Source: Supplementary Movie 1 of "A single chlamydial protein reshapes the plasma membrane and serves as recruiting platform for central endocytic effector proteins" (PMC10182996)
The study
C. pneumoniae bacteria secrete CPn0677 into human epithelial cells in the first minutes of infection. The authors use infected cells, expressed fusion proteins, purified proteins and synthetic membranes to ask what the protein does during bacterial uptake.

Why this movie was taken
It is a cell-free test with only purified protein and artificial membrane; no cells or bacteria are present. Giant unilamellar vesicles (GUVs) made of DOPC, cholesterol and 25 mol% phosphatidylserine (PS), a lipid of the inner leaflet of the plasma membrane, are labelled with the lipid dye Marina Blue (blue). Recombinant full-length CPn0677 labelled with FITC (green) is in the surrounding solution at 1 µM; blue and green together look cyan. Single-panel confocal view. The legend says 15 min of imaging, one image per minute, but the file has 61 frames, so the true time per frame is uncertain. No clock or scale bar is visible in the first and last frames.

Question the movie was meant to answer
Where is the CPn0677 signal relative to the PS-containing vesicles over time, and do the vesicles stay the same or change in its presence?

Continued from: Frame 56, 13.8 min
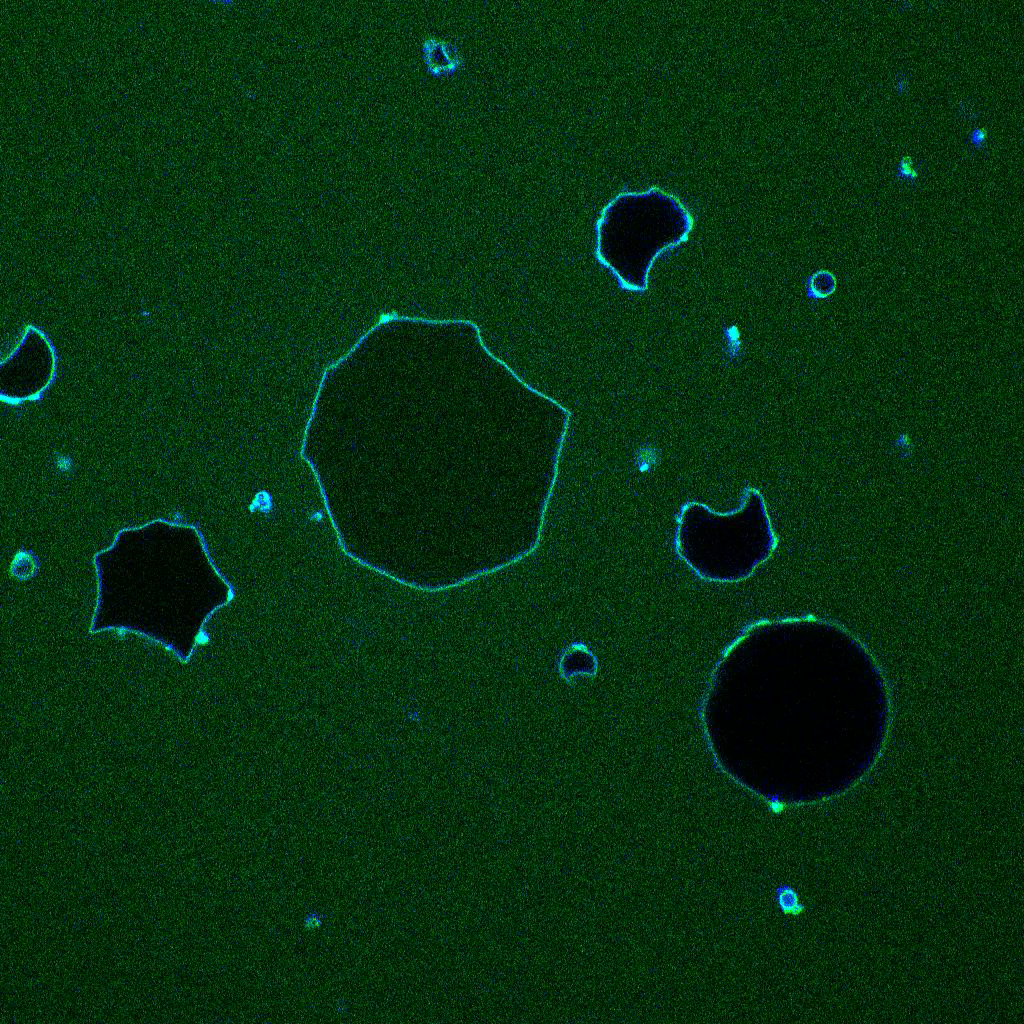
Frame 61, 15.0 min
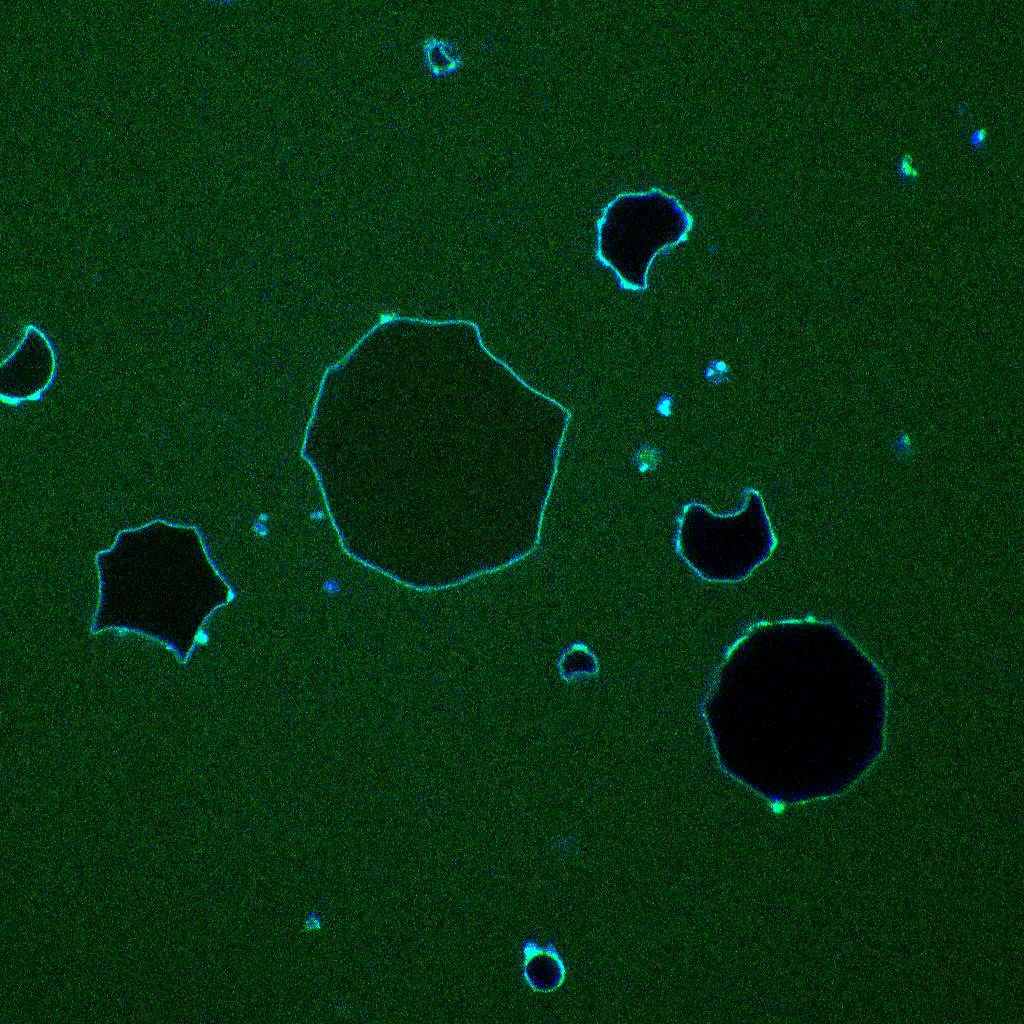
The last large holdout, the lower-right CPn0677-coated GUV, is now buckling all the way round, so its roundness reflected delay rather than resistance. Its left flank was already faceted; from about 14.3 min its smooth right half followed, and by 15.0 min the whole outline is a polygon with straight sides and blunt corners. This resembles the largest GUV's sequence, including smooth shrinkage by roughly 4–5% in radius while still round and facets where no bright patches lie. A threshold would explain the long lag and quick finish: the membrane stays round until volume loss makes buckling easier than uniform shrinkage.

Its lumen holds under 3% of the outside FITC, so faceting does not require protein entry. The largest GUV, filled to about 70%, leaked well before it buckled, while the left-hand one, now above a quarter, leaked afterwards. Leak and buckling therefore come in either order and may have separate causes. Different starting tension, lamellarity or size could set each delay.

The other GUVs are nearly static and probably near balance. CPn0677 stays on the membranes while GUVs deform at different times. Without a protein-free control here, osmotic deflation alone cannot be excluded.

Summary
CPn0677 binds PS-containing GUVs without cells, enzymes or ATP, and the coated vesicles later lose their round shape; several also become leaky. At 0.0 min FITC-CPn0677 already lines smooth, round vesicles whose lumens exclude it. The largest GUV leaks at once, its lumen rising to about 20% of the outside FITC by 2.0 min, 60% by 7.8 min and 70% by 15.0 min. Shape change lags behind binding. By 3.8 min the left-hand and several smaller GUVs have inward arcs between outward corners. The largest, round at first, is faceted by 7.8 min and caved in on one side by 9.8 min, while small scallops on the left-hand GUV merge into broader dents. The left-hand lumen then fills to about 27%. Shapes nearly settle, but the lower-right GUV facets from about 11.5 min on its left flank and all round by 15.0 min, still sealed. Inward movement between held corners suggests falling enclosed volume beneath a surface that resists smooth shrinkage; the movie shows neither a coat's structure nor water flow. Times assume the 61 frames span 15 min; at one frame per minute they would be four times longer.

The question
CPn0677 is on the PS-containing membranes from 0.0 min onward: its rim signal exceeds that of the surrounding solution, with little rise before the vesicles deform. The vesicles change, from round at 0.0 min to scalloped (3.8 min), faceted (7.8 min) and partly caved in (9.8 min), with the last large one polygonal at 15.0 min. FITC also enters the largest and later the left-hand, upper-right and partly visible left GUVs. Location and change are clear; cause is not. No vesicles without CPn0677 or PS are shown under these conditions. In the companion movie listed without CPn0677 (actin, mini-WASP, Arp2/3), some PS-GUVs also scallop, while with CPn0677 and actin most stay round. A similar protocol mixes sucrose-grown GUVs into a buffered protein solution (PMC11344771), so osmotic mismatch or evaporation could deflate them. No inward budding or vesicle uptake is seen.

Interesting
1. GUVs hold straight sides and sharp corners (7.8 and 15.0 min). Faceting is certain; a solid-like CPn0677 coat is a low-to-moderate-confidence guess, since scallops also occur in the companion movie without it. FRAP of protein and lipid, micropipette aspiration, and iso-osmotic and deflated protein-free controls would test it.

2. Leak and buckling come in either order: the largest GUV leaks before buckling, the left-hand one after, and the lower-right buckles sealed. This is certain; whether CPn0677 opens pores is unknown. In the companion movie with CPn0677, one GUV also suddenly fills with actin to nearly half the outside level. Inert dyes of several sizes, with and without CPn0677, would test this and separate protein from free FITC.

3. The largest GUV's rim loses about half its lipid signal, mainly between 3 and 9 min, while the left-hand rim barely changes, so uniform bleaching does not explain it. It ends near the left-hand rim's level, which would fit loss of a second bilayer; lipid shedding is also possible. Confidence is low. Lamellarity assays and bleaching controls would test it.

